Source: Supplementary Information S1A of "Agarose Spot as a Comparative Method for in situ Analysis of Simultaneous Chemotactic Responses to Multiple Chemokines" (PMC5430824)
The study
The authors place small drops of 0.5% agarose, with or without a chemokine, on a glass-bottomed dish, let them set, and cover them with medium containing suspended cells. They use this to compare how cultured human cancer cells behave towards different chemokines.

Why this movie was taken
It is an example of time-lapse recording for cell tracking. The text describes S1 as PC-3 (human prostate cancer) cells with a spot containing CCL21, a ligand of the receptor CCR7. There are three S1 files with no individual descriptions, so the exact content of the spot in S1A is not certain. Single panel, grey-scale transmitted light, no fluorescent marker. The curved line is taken to be the edge of the agarose spot, with the spot at upper right and open medium at lower left. Images are stated to be 5 min apart; the printed clock runs from 07:30 to 18:55, probably hours:minutes (whether elapsed time or time of day is not stated). No scale bar.

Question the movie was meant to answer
How do cells near the spot edge and cells away from it move over time, and does their movement have a preferred direction?

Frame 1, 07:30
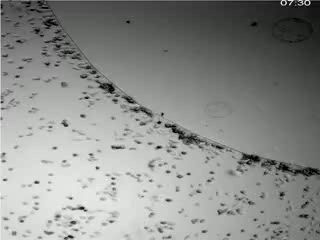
PC-3 prostate cancer cells are crawling, or preparing to crawl, on glass beside an agarose drop that probably holds CCL21. In other work, CCL21 binding to CCR7 signals through Gi proteins to bias actin assembly toward the side of higher chemokine, while integrins grip the substrate and myosin pulls up the rear. A protein this small should leak out of the gel within hours, so any gradient would be steepest at the edge and flatten with time. The experiment asks whether cells near that edge move toward or under the gel more than distant cells do, rather than wandering at random.

At this point the cells lie scattered over the open glass, some compact and dark, others drawn out and paler, which suggests a mix of rounded and attached, spread cells; the image seems stretched sideways, so their shared long axis is weak evidence of alignment. Cells are already packed into clumps along the gel border, whereas the spot is nearly empty apart from a few dark bodies that may be cells or debris. That crowding could reflect earlier attraction, but cells sliding off the drop during seeding, or stopped by its edge, would produce the same band. One frame cannot separate these.

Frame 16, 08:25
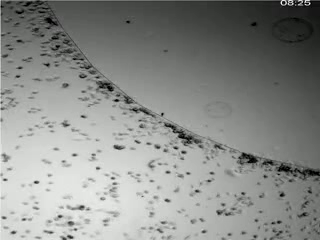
The PC-3 cells are changing shape and shuffling locally, with no evident net advance toward the gel. Away from it, most cells can be matched to their earlier positions 55 minutes later, having shifted by about a cell length or less. A long, dark group in the open medium shortens and thickens gradually, probably as actomyosin contraction draws its cells together. The gel border stays fixed, so these changes are not stage drift.

Cells at the border are remodelling more: clumps loosen in places and compact in others. One dark, compact cell just outside the gel fades between about 07:45 and 08:00, perhaps flattening, joining neighbours or leaving focus. No cell visibly crosses into the spot, and its dark bodies hold still, favouring debris or immobile cells over migrating ones.

Since the border was crowded from the start, contact and crowding explain its activity as well as CCL21 does. Slow crawling could also hide a weak directional bias over so short a time.

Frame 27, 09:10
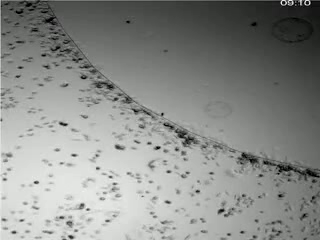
The PC-3 cells packed against the gel are spreading out of their clumps, and along the most crowded stretch of the border some may be starting to probe past the edge. There the dark aggregates turn ragged, and faint, thin projections reach just across the line, clearest from about 09:00. These are probably actin-driven protrusions exploring under the agarose. CCL21 acting through CCR7 could favour them, but so could crowding, which leaves edge cells little other free space. No cell body clearly enters the spot.

Away from the gel, cells still shift by little and without a shared direction. One just outside the border band darkens and compacts by about 08:35–08:45 and remains so, consistent with rounding for division or weakened adhesion; no daughters appear. Nearby, a thin process comes to link two cells, perhaps an extension or a trailing tail. Thus activity differs near the edge, but directed migration is not yet shown.

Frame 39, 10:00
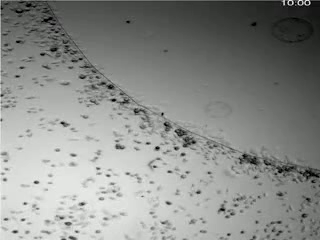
The PC-3 cells at the gel border are sending protrusions past the edge over a longer stretch, while one border strand lets go and swings back. Faint, flattened outlines now lie just inside the spot along the middle of the border, and finger-like projections are plainer beside the crowded stretch. These are probably thin lamellae, or whole spread cells, working beneath the agarose. This is stronger evidence of entry than before, but CCL21 attraction and crowding both still explain it.

The strand lay along the edge until about 09:40. By 09:50 its free end had curved into the open medium, while its other end stayed anchored, and by 10:00 it was looser and paler. So abrupt a swing suggests lost adhesion and released tension, perhaps helped by fluid movement, rather than crawling away from CCL21.

Distant cells still show no shared direction. The compact cell noted earlier remains dark without visible daughters, making division less likely than poor adhesion.

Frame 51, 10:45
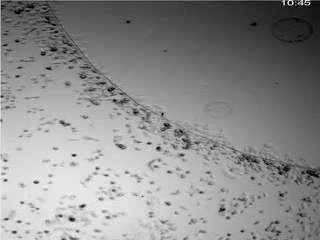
The PC-3 cells are now working past the gel edge along most of its length. Flattened outlines inside the spot have become denser and reach slightly deeper beside the crowded stretch, while its dark clumps thin out, as expected if cells spread from the aggregates beneath the agarose. Faint, slender outlines also cross the upper border, where cells are less tightly clumped. Tight crowding alone is therefore a weaker explanation, but CCL21 attraction and random spreading into free space both still fit.

The released strand stays curved until about 10:15, then loosens into irregular patches, suggesting that it was a chain of cells losing cohesion.

In the open medium, most cells stay near their earlier positions without a shared heading toward the gel. One elongated cell rounds up abruptly between 10:20 and 10:30 and remains dark, perhaps entering mitosis or losing adhesion; no daughters are visible. Any attraction from a distance is still undetectable.

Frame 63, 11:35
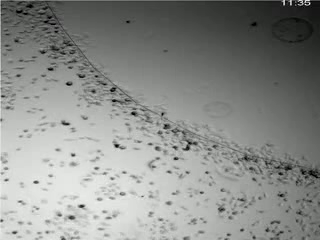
The PC-3 cells keep feeding out of the border clumps and beneath the agarose, where the front as a whole fills in more than it advances while one cell runs ahead. Flattened outlines just inside the spot are denser along the middle and crowded stretches, with the clearest added depth across the upper border. From about 11:00 a single faint, flattened cell lies clear of them, roughly two cell lengths in, just beyond the dark body that sits on the edge. So crawling under the gel is possible, and most cells simply have not gone that far. One such cell could be following CCL21 or wandering into free space.

Meanwhile a tight, ring-like aggregate outside the middle border breaks up by about 11:10 into separate cells and a smaller dark remnant; cell-cell contacts are probably yielding as cells gain traction on the glass.

In the open medium, one pale cell near the upper border band turns dark and compact by 11:10 and stays so, perhaps rounding for mitosis or detaching; no daughters appear. A small cluster farther out loosens and pales, probably by spreading. These cells still share no heading toward the gel, so any attraction appears confined to the edge, where random spreading fits equally well.

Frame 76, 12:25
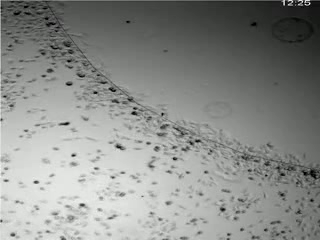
The PC-3 cells continue to rearrange along the gel edge more than they advance beneath it. The dark remnant of the ring-like aggregate outside the middle border loosens, while neighbouring cells form a ragged chain by about 12:00–12:10. By 12:25 this chain lies flattened against the edge, probably because cells gain traction while still adhering to one another. This is the clearest local shift of a group toward the spot so far, but it covers a short distance. Flattened outlines inside the gel become denser with only slight extension. The single cell ahead of them creeps a little farther and starts to veer sideways, along the edge rather than straight in, which argues against a steep pull from CCL21 at that depth; confinement may also limit it.

In the open medium, a dark, compact cell within a distant cluster pales by about 12:00, leaving a broad, faint patch, probably by spreading, though loss of focus is possible. Another dark cell lengthens, and a dark pair pivots nearly in place. These differing changes suggest local remodelling of adhesion and cytoskeleton, not a shared response to a gradient.

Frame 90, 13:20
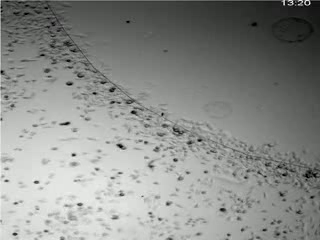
The PC-3 cells at the middle border are pulling back together while others keep going under the agarose. The chain that lay flattened along the edge shortens into a dark clump by about 12:45 and is a compact, partly ring-like aggregate by 13:20, still just outside the gel. Cell-cell adhesion and actomyosin tension are probably outcompeting traction on the glass, so the earlier shift toward the spot now looks like reversible rearrangement. Elsewhere, flattened outlines thicken and reach about half a cell length deeper along the upper border, less along the crowded stretch. The cell ahead of the front keeps crawling, about three cell lengths inside and mostly parallel to the edge, and a second faint outline leads off the upper border.

In the open medium, a dark cell sits in the end of a hooked outline near the border. That outline has not moved or changed shape since 07:30, so it is probably a mark or fibre on the glass, not a cell sensing a gradient. Another cell or small cluster farther out becomes dark and compact by about 12:55, again without obvious daughters. Most distant cells still share no heading, so long-range attraction by CCL21 remains undetected.

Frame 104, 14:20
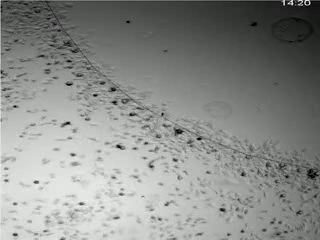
The PC-3 cells at the border are splitting between two behaviours: some aggregates tighten while looser neighbours keep spreading under the agarose. The middle-border aggregate loses its ring-like form and is a smaller, solid dark clump by 14:20, still outside the gel, and the mass at the far end of the crowded stretch also condenses. Cell-cell adhesion and actomyosin tension probably hold these groups back. Between them, spiky outlines inside the spot become denser and reach slightly deeper, so entry continues slowly along the whole border. No group leads it, but single cells do: the one beyond the middle border and one off the upper border now lie clearly ahead of their neighbours. Breaking free of contacts may matter as much as CCL21 in deciding which cells go far.

Just outside the middle border, thin lines fan out around one cell from about 13:50 and are clearer by 14:20. They could be protrusions or stretched tails under tension.

In the open medium, the dark cell in the hooked outline stays put. Another cell draws out by about 13:50 while staying in place. Directed movement from a distance remains unseen.

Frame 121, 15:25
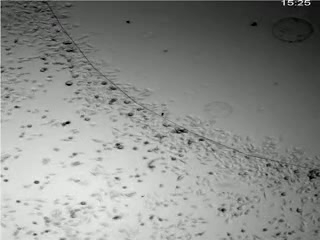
The PC-3 cells at the border are swinging back from contraction to spreading. The solid middle-border clump turns ragged from about 14:55 and lies drawn out along the gel edge by 15:25, probably because traction on the glass again outweighs cell-cell adhesion and actomyosin tension. This makes its earlier tightening look like one phase of a back-and-forth, not a stable block to migration. Nearby, the fan of thin lines fades, and a dark, compact cell beside it flattens into a pale, star-like patch by about 15:15, as expected for spreading.

Beneath the agarose, the front moves about half a cell length deeper along the middle and crowded stretches and fills in along the upper border without going farther. The single cell beyond the middle border keeps crawling, but parallel to the edge, so being ahead of the front does not mean heading steadily inward. Slow dispersal from crowding explains this as well as CCL21 does.

In the open medium, one dark cell pales and stretches out by about 14:55, roughly parallel to its neighbours' long axes. No heading toward the gel emerges.

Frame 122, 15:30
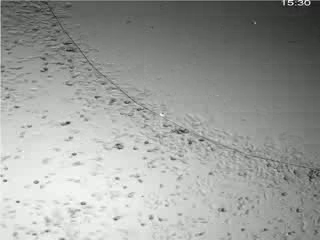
The PC-3 cells probably did little in these five minutes; the abrupt change looks mostly optical. Many dark, compact cells pale at once on both sides of the border band, while non-migrating bodies in the spot fade or flip from dark to bright and its ring-shaped outlines vanish. Cells could not remodel together that fast, so a focus shift, worsened by coarse compression, fits better. The gel edge and many recognisable cells, including a dark pair and a tight cluster in the open medium, hold their places.

The hooked outline, which has been fixed all along, breaks into small fragments of contrast at the same spot, and the dark cell in its end fades with it. Because the outline does not migrate, its fading also points to focus rather than to cell movement or detachment. Outlines beneath the agarose persist without added depth.

This weakens earlier readings of single cells darkening or paling as rounding or spreading, since focus alone can produce that contrast. Directed migration toward CCL21 remains unshown.

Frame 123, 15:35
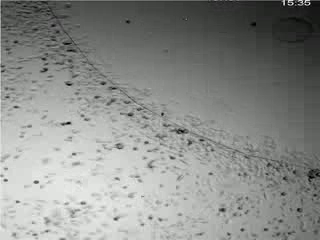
The PC-3 cells have essentially stayed where they were, and the sudden paling five minutes ago has reversed. Compact cells along the border band darken again in place, the bodies inside the spot and on its edge flip back from bright to dark, and a ring-shaped outline in the gel reappears. Recovery this fast, in cells and non-migrating bodies together, confirms a passing focus change rather than rounding or contraction. Flat cells on the glass changed less, so the objects that flipped may be taller or sit at a different height.

The hooked outline just outside the border band returns in the same place and shape, with the dark cell still in its end, so that cell neither moved nor detached.

Outlines beneath the agarose persist at similar depth, and distant cells, including the dark pair, keep their places. With crawling this slow, five minutes adds no evidence for or against attraction by CCL21.

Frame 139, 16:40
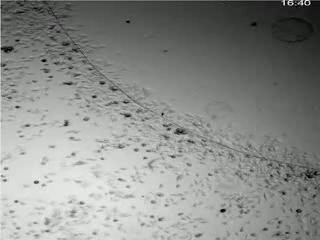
The PC-3 cells keep seeping under the agarose. Along the crowded stretch, flattened outlines reach deepest and gain the most ground, about a quarter of a cell length, while along the upper and middle border they mainly become denser; a sharper image may exaggerate part of this. Single cells lie ahead of this front in all three stretches. The advance is still slow and spread along the border, so it fits random spreading into free space as well as CCL21 attraction.

Border aggregates still go opposite ways. The middle clump stretches further along the edge until about 16:05 and re-compacts by about 16:35, supporting a back-and-forth between contraction and spreading, while the far-end mass frays at its margin but keeps its overall size.

In the open medium, the dark pair turns steadily from lying side by side to nearly end-on to its first axis by 16:20, barely changing place. The cells probably adhere to each other and pull unequally on the glass, so motility is active without net travel. A large dark aggregate appears at the margin of the field between 15:35 and 15:40 and then stays put, too abruptly for crawling; it probably drifted in and settled. The dark cell in the hooked outline pales by about 16:15, leaving the outline itself unchanged; it may have spread.

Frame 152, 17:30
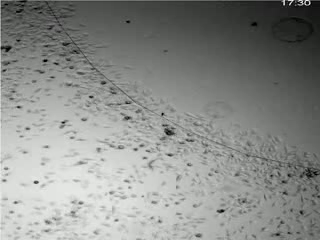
The PC-3 cells are still working beneath the agarose while their largest middle-border clump pulls away from the edge. Flattened outlines inside the spot are denser and reach slightly deeper beside the crowded stretch. A few single cells lie farther in than the rest: one beyond the crowded stretch stands apart from the front by about 17:05, and a faint, slender one off the upper border keeps moving inward. Meanwhile the clump, touching the edge at 16:40, rounds up by about 17:00 and then shifts gradually along and away from the gel, becoming ragged again by 17:30. Actomyosin contraction and stronger grip on neighbours outside the gel probably tow it as a unit. This net retreat shows that nearness to the spot does not by itself dictate direction, even if CCL21 is present.

Just outside the border, separate dark patches become joined by a thin strand by about 17:15, trailing into the open medium from a cell near the edge; it could be a stretched tail or a neighbour's extension.

Farther out, the dark pair tilts by 17:15 while nearly staying in place, consistent with unequal traction between adhering cells. Distant cells share no heading, so attraction and random dispersal remain unresolved.

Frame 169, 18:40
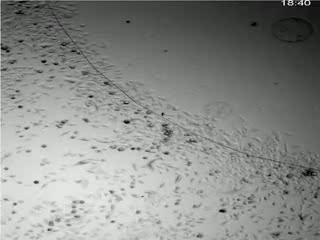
The PC-3 cells of the middle-border clump are loosening again without resuming their retreat. The clump stays compact until about 18:15, then draws out into a ragged string of patches running away from the edge by 18:40, as expected if traction on the glass again outweighs cell-cell adhesion. Its earlier withdrawal therefore looks like part of the back-and-forth, not steady movement away from the spot.

Nearby, the thin strand shortens by about 17:55 and is gone by 18:15, while the dark cell at its end stays put, probably because a stretched process retracted. Farther out, two cells in a loose row darken and draw side by side by 18:25; both were present earlier, so this is contact, not division.

Beneath the agarose, the front is uneven: it still gains about half a cell length beside the crowded stretch, where slender cells now point inward ahead of the rest, but adds little along the upper and middle border. Local crowding feeding the advance would explain that pattern; differences in confinement or in remaining CCL21 could too. At least one distant dark cell fades abruptly between 18:35 and 18:40, probably through a compression update, so its fate is unknown; the rest share no heading.

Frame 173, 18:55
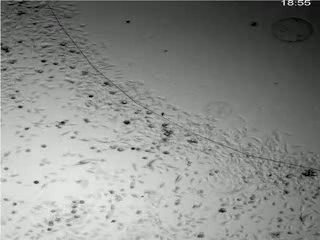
The PC-3 cells barely change in these last 15 minutes. The middle-border clump stays a ragged string just outside the gel, so its loosening has neither reversed nor become dispersal, and outlines beneath the agarose gain no visible depth. A smaller aggregate beside it tightens slightly, while the large aggregate that settled in the open medium becomes a little more irregular by 18:50. Small adjustments of adhesion and contractility probably explain both, though slight focus changes could contribute. Distant cells hold their places.

Over the whole movie, cells near the edge spread slowly under the gel along most of the border, to roughly three or four cell lengths, with a few single cells going farther, while their clumps alternately contracted and loosened. Distant cells remodelled without a visible shared heading. This fits short-range attraction by CCL21, but also dispersal from a crowded border into empty space. Separating these needs a matching spot without chemokine.

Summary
PC-3 cells crawl by pushing out actin-driven protrusions, gripping the glass and pulling up the rear; elsewhere, CCL21 acting through CCR7 can bias this direction. At 07:30 the cells crowd against a nearly empty spot, many dark and compact. By 10:45 flattened cells lie one to two cell lengths inside most of the edge; by 14:20 two to three, and by 18:55 they form a continuous band about three cell lengths deep, about four beside the crowded stretch, while most border clumps have thinned. The advance is slow and sustained; late gains are mainly at the crowded stretch. From about 11:00 a few single cells crawl ahead of this front, partly inward and partly parallel to the edge. The band outside the edge also broadens and fills with pale, spread cells, so dispersal runs both ways. A middle-border clump tightens (13:20–14:20), loosens (15:25), re-compacts (about 16:35), retreats (17:30) and loosens again (18:40), probably as cell-cell tension and traction compete. The brief change at 15:30, reversed at 15:35, was a focus shift. Distant cells mostly remodel locally.

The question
The movie answers this partly. Cells near the edge show a population-level advance under the gel. The authors' companion recordings show the same field with tracks drawn: ten cells under the gel end roughly 1.5 to 5 cell lengths inside it, whereas nine cells tracked farther away end within about two cell lengths of where they began, some toward the gel, some away and some sideways. The tracked cells were chosen by the authors, so this shows a contrast between edge and distance, not its cause. The same companions begin at 04:00 with rounded cells already packed against the edge, so the crowding precedes everything seen here and probably dates from seeding or early settling. In agarose spots loaded with vesicles, border endothelial cells moved directionally while remote cells wandered at random whatever the load (PMC10605981), a similar pattern. But melanoma cells also spread out of a crowded region in uniform medium, steered by gradients they make themselves (PMC4196730), so inward movement alone does not show CCL21 attraction. Nor is a gradient certain to last: 10 kDa dextran gradients under agar persisted up to six hours (PMC8033042). No chemokine-free spot was filmed; that control is needed.

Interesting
First, cells under the gel cross the border obliquely: along the steep upper edge they lie sideways, whereas along the shallower crowded edge many point inward. Their neighbours just outside the edge have nearly the same orientation in each stretch, so the alignment is not special to the gel and probably reflects expansion or contact alignment, though a gradient remains possible. I am moderately sure; the apparent sideways stretch exaggerates the first group. Measuring orientation in unstretched images, with and without CCL21 or CCR7 blockade, would test it.

Second, one clump's alternating contraction and spreading suggests competing adhesion and actomyosin tension. I am fairly sure of the shape changes, unsure of the mechanism. Mild myosin inhibition or cadherin blockade, with labelled actin, could test it.

Third, single cells go ahead of the front while clumped neighbours stay behind, and one of them travels along the edge for hours. Release from cell contacts may matter more than guidance; confidence is low. Separately, the border population looks larger by 18:55. Clumps flattening into countable cells is likeliest, but division or recruitment could contribute; nuclear labelling would separate these.

